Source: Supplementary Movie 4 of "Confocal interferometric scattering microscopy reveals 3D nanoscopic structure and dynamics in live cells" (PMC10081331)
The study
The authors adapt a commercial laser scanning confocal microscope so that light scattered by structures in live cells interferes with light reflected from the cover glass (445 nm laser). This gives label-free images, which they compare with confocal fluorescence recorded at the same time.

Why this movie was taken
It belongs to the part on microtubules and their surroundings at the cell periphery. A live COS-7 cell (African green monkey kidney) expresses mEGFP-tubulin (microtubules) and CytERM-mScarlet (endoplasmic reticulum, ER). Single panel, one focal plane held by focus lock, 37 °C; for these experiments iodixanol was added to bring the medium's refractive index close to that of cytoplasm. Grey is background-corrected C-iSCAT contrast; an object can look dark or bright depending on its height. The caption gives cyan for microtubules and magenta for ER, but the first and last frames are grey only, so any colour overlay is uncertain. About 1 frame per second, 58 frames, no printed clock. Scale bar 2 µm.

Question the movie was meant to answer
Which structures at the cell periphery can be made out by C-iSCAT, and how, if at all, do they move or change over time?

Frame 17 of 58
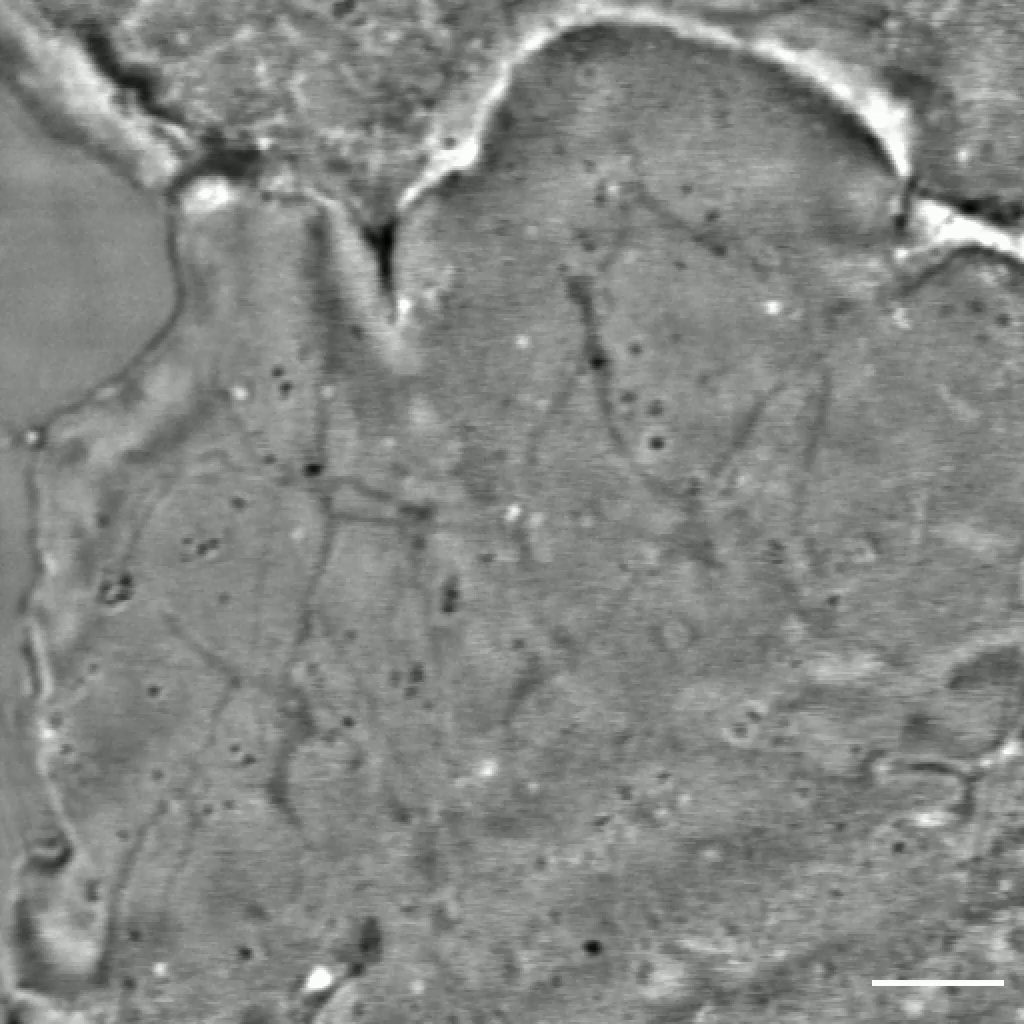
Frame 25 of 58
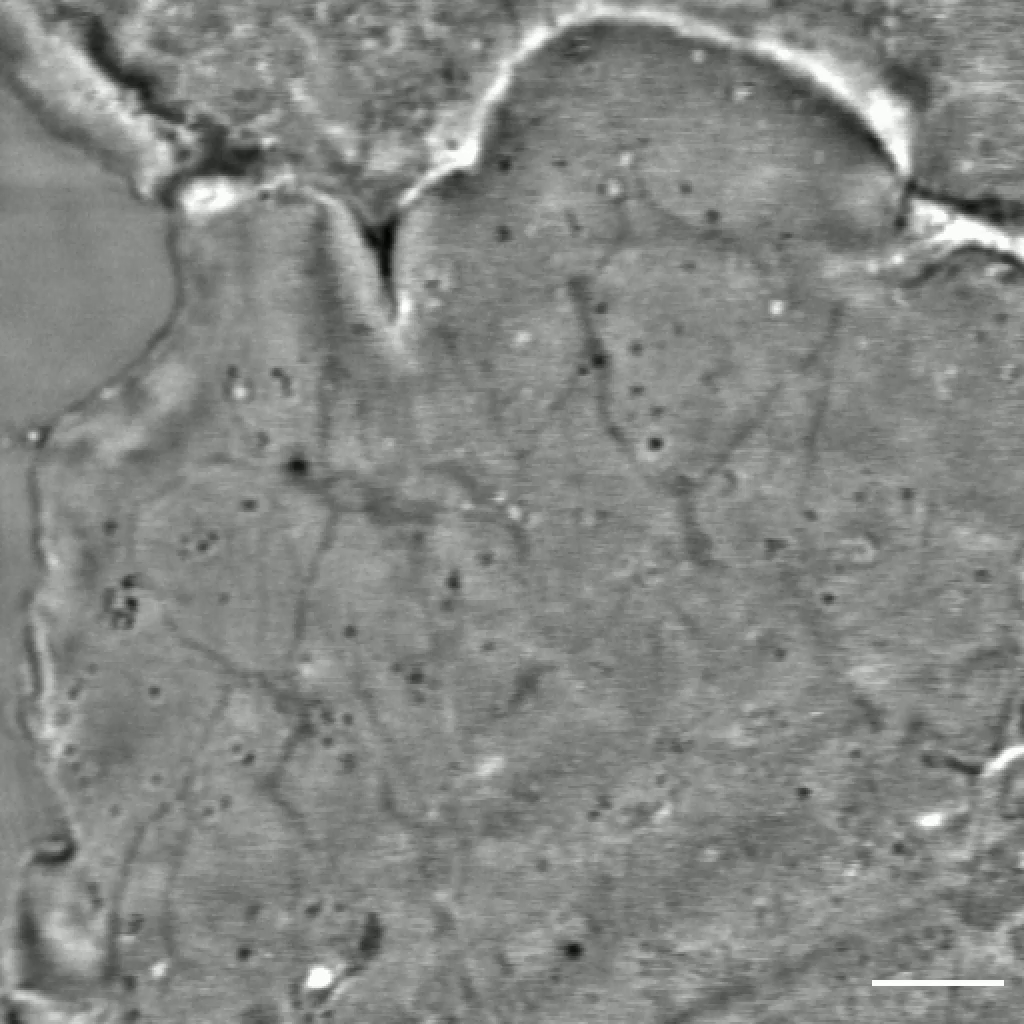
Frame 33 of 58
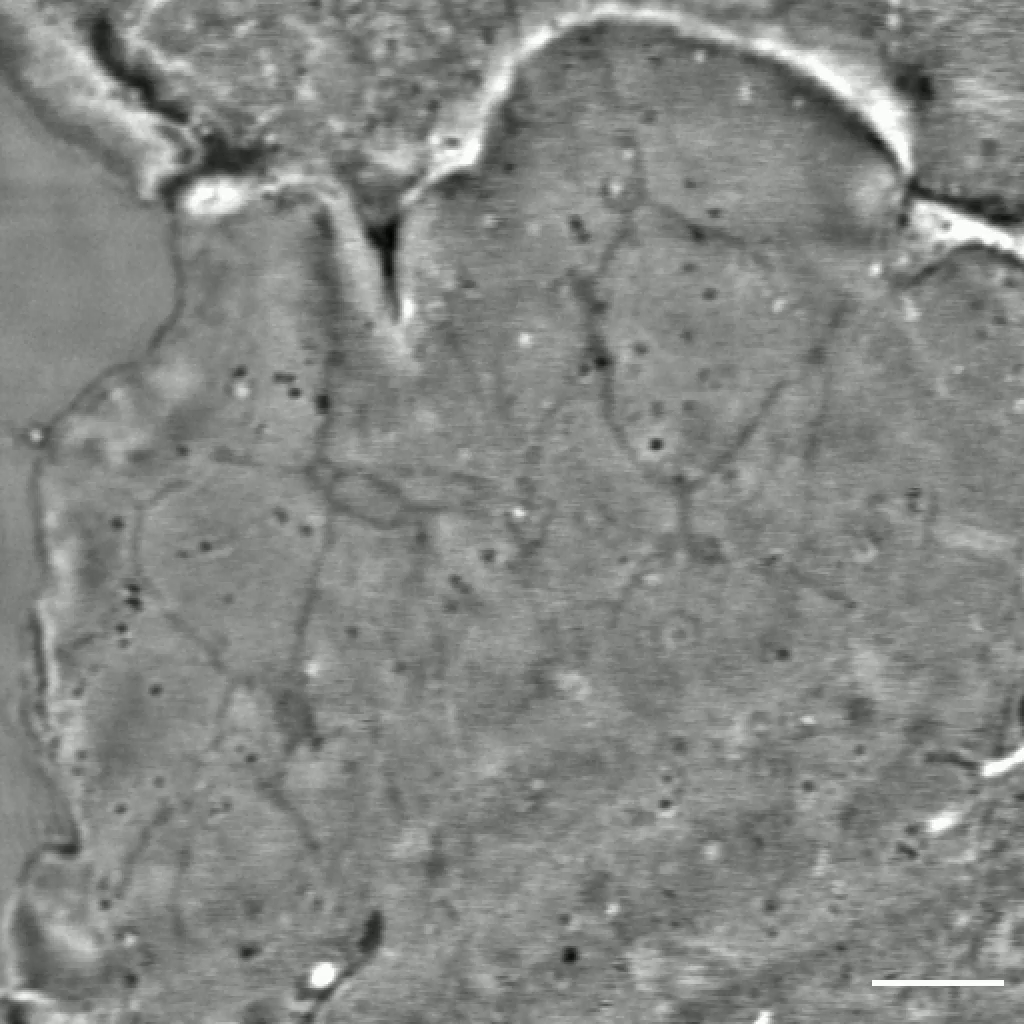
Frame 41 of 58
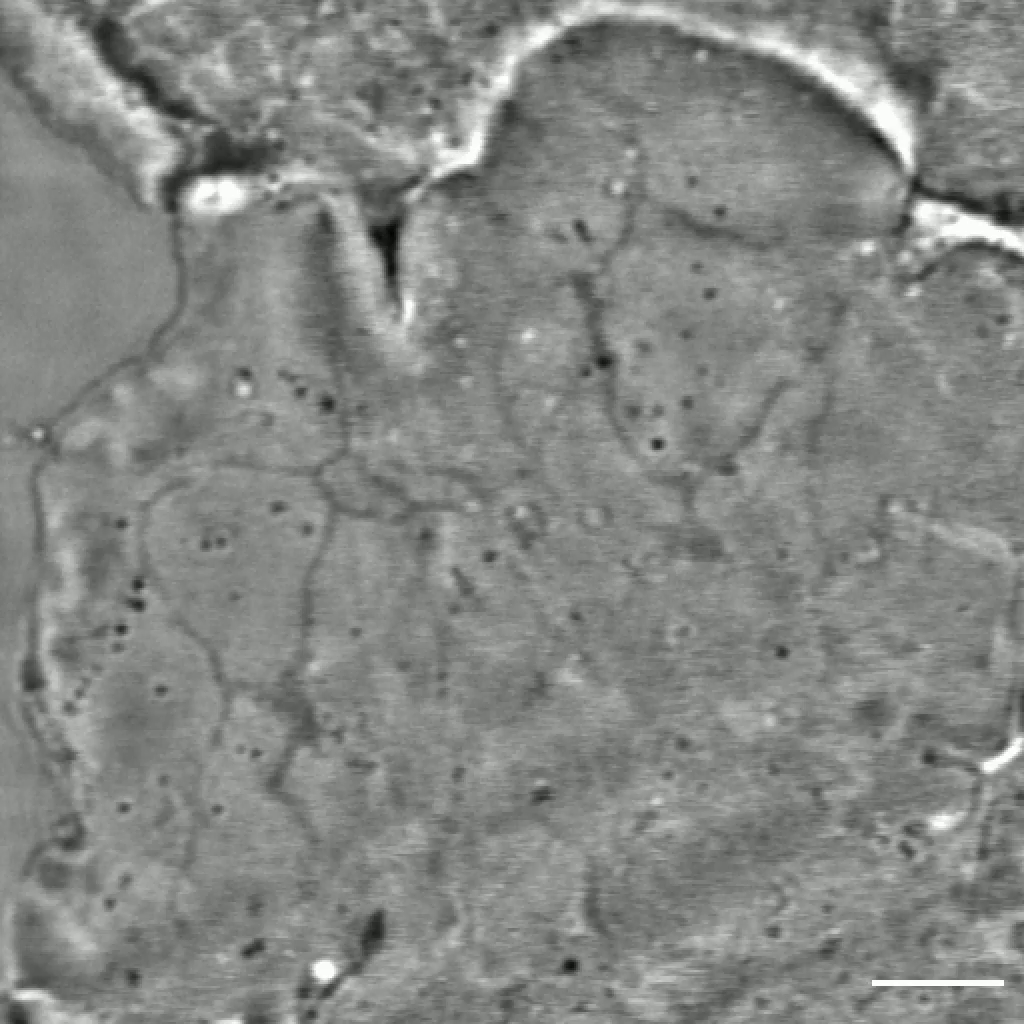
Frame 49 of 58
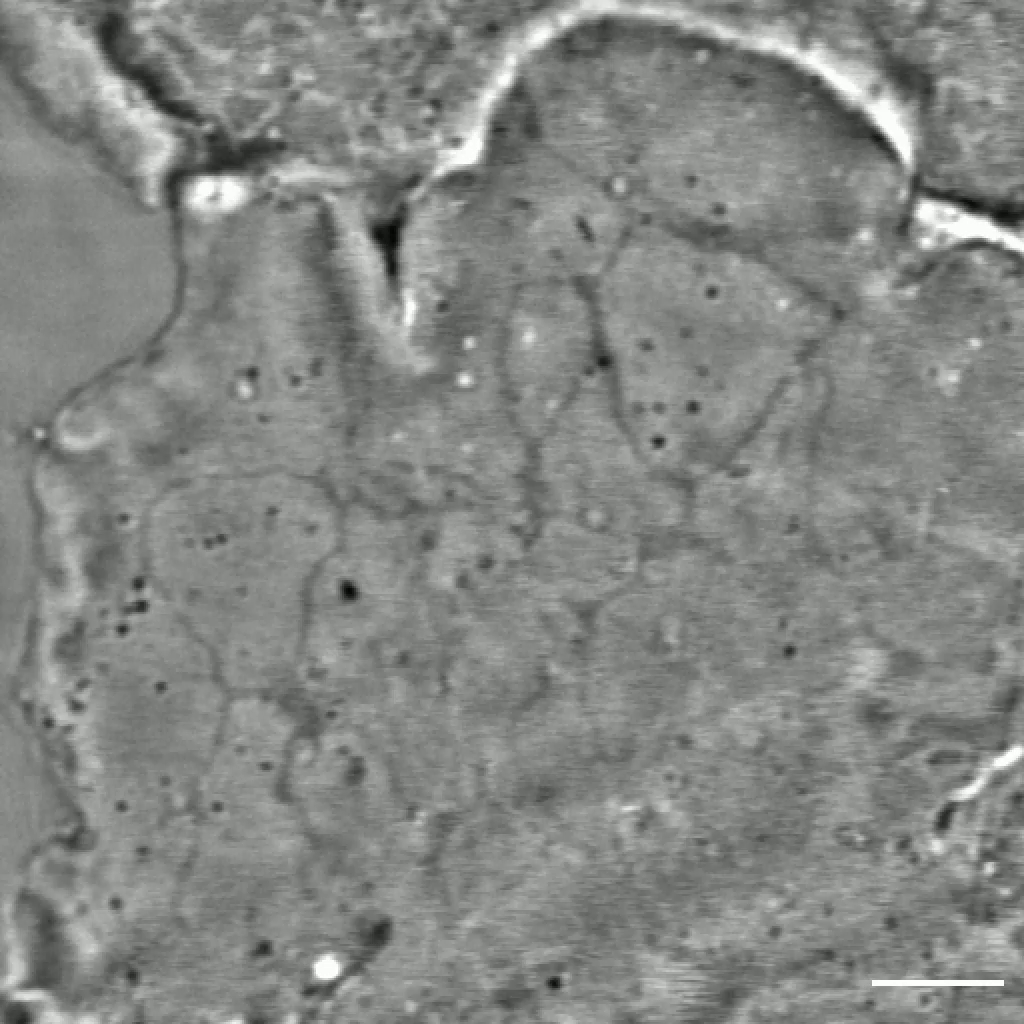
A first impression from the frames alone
ER node opens into a tiny ring after its resident vesicle leaves, then the ring closes. The dark body sits at the junction through frame 23, is displaced at frame 25 and is on its way toward the cleft by frame 27. A small loop then shows at the vacated node. It is a ring roughly 0.3-0.4 µm wide at frame 31, and it is hard to find by frame 36. The ER may have been wrapped around the vesicle at a contact site, so that departure left an empty collar that shrank under membrane tension. Alternatively, the departing cargo pulled a junction apart, or the dark body had simply hidden a ring already there. Ring closure is known for ER polygons; a vesicle-sized ring left by cargo is the new possibility here.

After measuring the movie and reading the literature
Tiny ER loop opens after vesicle leaves, closes
In one event, a loop about a third of a micrometre wide opened at a junction of what is probably the endoplasmic reticulum just after a dark vesicle-like body jerked sideways and left, and it closed within about seven seconds; its changing shape fits a strand being tugged better than an empty collar, but cause was not tested.

The tests that would establish cause could not be made. There is no ER fluorescence at the time of the event, no tether manipulation, and my attempt at a base rate failed because the ring detector was not specific. What follows concerns one event in one cell.

A dark vesicle-like body sits where several strands meet. It stays within about 10 px of one spot from frame 6 to 24, jumps about 0.34 µm left in frame 25, and is about 1 µm away, along the vertical tubule, by frame 27. In all seven frames 27-33 the vacated node holds a closed hole, 15-31 grey levels deep against noise of 5-7; at frame 34 it is no longer enclosed. The ring is real and near the stated size. Its score alone would not prove this, since similar scores arise in the same window at other frames; the run of seven frames and the visible outline do.

An empty collar should be round and largest at once. Instead the hole begins as a slanted slot, 0.41 by 0.19 µm, reaching towards a left junction on the side the body jumped to. It is largest and round at frame 31 (0.087 µm²), then falls to 0.045 µm² as the left junction comes back. I infer that the body tugged a branch as it left and that tension closed the loop. Pulling, tethering and tension are untested, and junction positions were read by eye.

Several results count against a general link. Of three moves of a dark body examined here, one left a ring; two, at frames 1-4 and 45-48, did not. A faint gap may reappear near the node at frames 38-41 with no vesicle there. Neighbouring polygons reshape throughout. A loop hidden under the body before frame 25 is possible, although none showed when the image shifted in frames 2-4. Movie 5 is the same field; Movie 2 gave no clear case among 12 inspected.

Figure 4 shows this node at the start but neither figure nor text mentions the event. The nearest paper opened, PMC11494354, already describes small COS-7 ER loops contracting under tension and ER pulled by endosomes and lysosomes. Left as new is one loop opening as a vesicle leaves its junction: a modest example of known mechanics. Fast two-colour imaging of many departures and of control junctions would decide whether the link is real.

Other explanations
(1) Loop already there, hidden under the dark spot: about 20%. FOR: the spot, roughly 0.3 µm across, covers much of the later hole; several strands meet there; first-time-point ER fluorescence shows another small loop just up and right. AGAINST: when the dark image shifted in f2-4, no hole was seen at its former place, so it would have formed at f5-24. It overlaps the best explanation, since a hidden loop could have been stretched.
(2) Unrelated tubule remodelling coinciding with departure: about 15%. FOR: neighbouring polygons reshape throughout f7-58; a gap may reappear at f38-41 with no vesicle; only 1 of 3 moves gave a ring. AGAINST: onset within about 2 s of the jump, with the left junction on the side of the jump.
(3) Vesicle-fitting ER collar left empty: about 10%. FOR: position, and diameter 0.33 µm at f31, are similar to the spot. AGAINST: a collar should be round and largest at departure; it is a slot first and its area peaks 4 s later. The spot size is set largely by optical blur, so the size match says little.
(4) Interference ring of a particle, or noise: about 5%. FOR: such false rings occur elsewhere and the score reaches similar values in the window at other frames. AGAINST: centre close to local background (-9 to +16 grey levels), strands join the rim, slot shape, 7 consecutive frames.

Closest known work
Nearest opened: PMC11494354 (passages), COS-7 ER as a liquid network. Same: tension-driven junction sliding, doubly connected junctions forming small loops that contract, ring closure within seconds, tubules pulled out by attachment to motile endosomes or lysosomes; it says some closures act in endosome fission and others seem unrelated to organelles. Left as new: only the timing, one loop seen to open at a junction just after a vesicle-like body leaves it.
PMC6314542 (passages): nanoholes in ER sheets of COS-7 by STED. Same: dynamic subdiffraction holes. Differs: in sheets; no vesicle departure in the passages read.
PMC8355327 (passages): ER tubule motion, trafficking organelles proposed as a cause. Differs: no ring in the passages read.
PMC10081331 (source, opened): ring closure in another cell.
PMC8732269 (title and abstract only): ER proteins and organelle distribution.
Leads from memory, not read: Friedman 2013, Guo 2018, Lu 2020, Spits 2021 on ER moving with, or reshaped by, endosomes and lysosomes. Two ids tried from memory were not in the open collection.

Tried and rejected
Automated ring search in Movie 4 as a base rate: 427 linked tracks, 24 with at least 4 detections. Eleven other candidates were inspected; nearly all were bright spots with dark surrounds, vesicle clusters, open angles between tubules or texture, not closed ER loops. The detector is not specific, so there is no usable base rate for rings at junctions without a vesicle. The same search in Movie 2, averaged to 1 s, was dominated by bright particles and stable small polygons. Tracking after f45 jumped to another dark body and was discarded; the moves at f45-48 were judged by eye. The tracker also slipped at f3-4 and f30. Direct retrieval of two endosome/lysosome-ER papers failed and a last search was refused, so absence from the literature is only weakly supported.

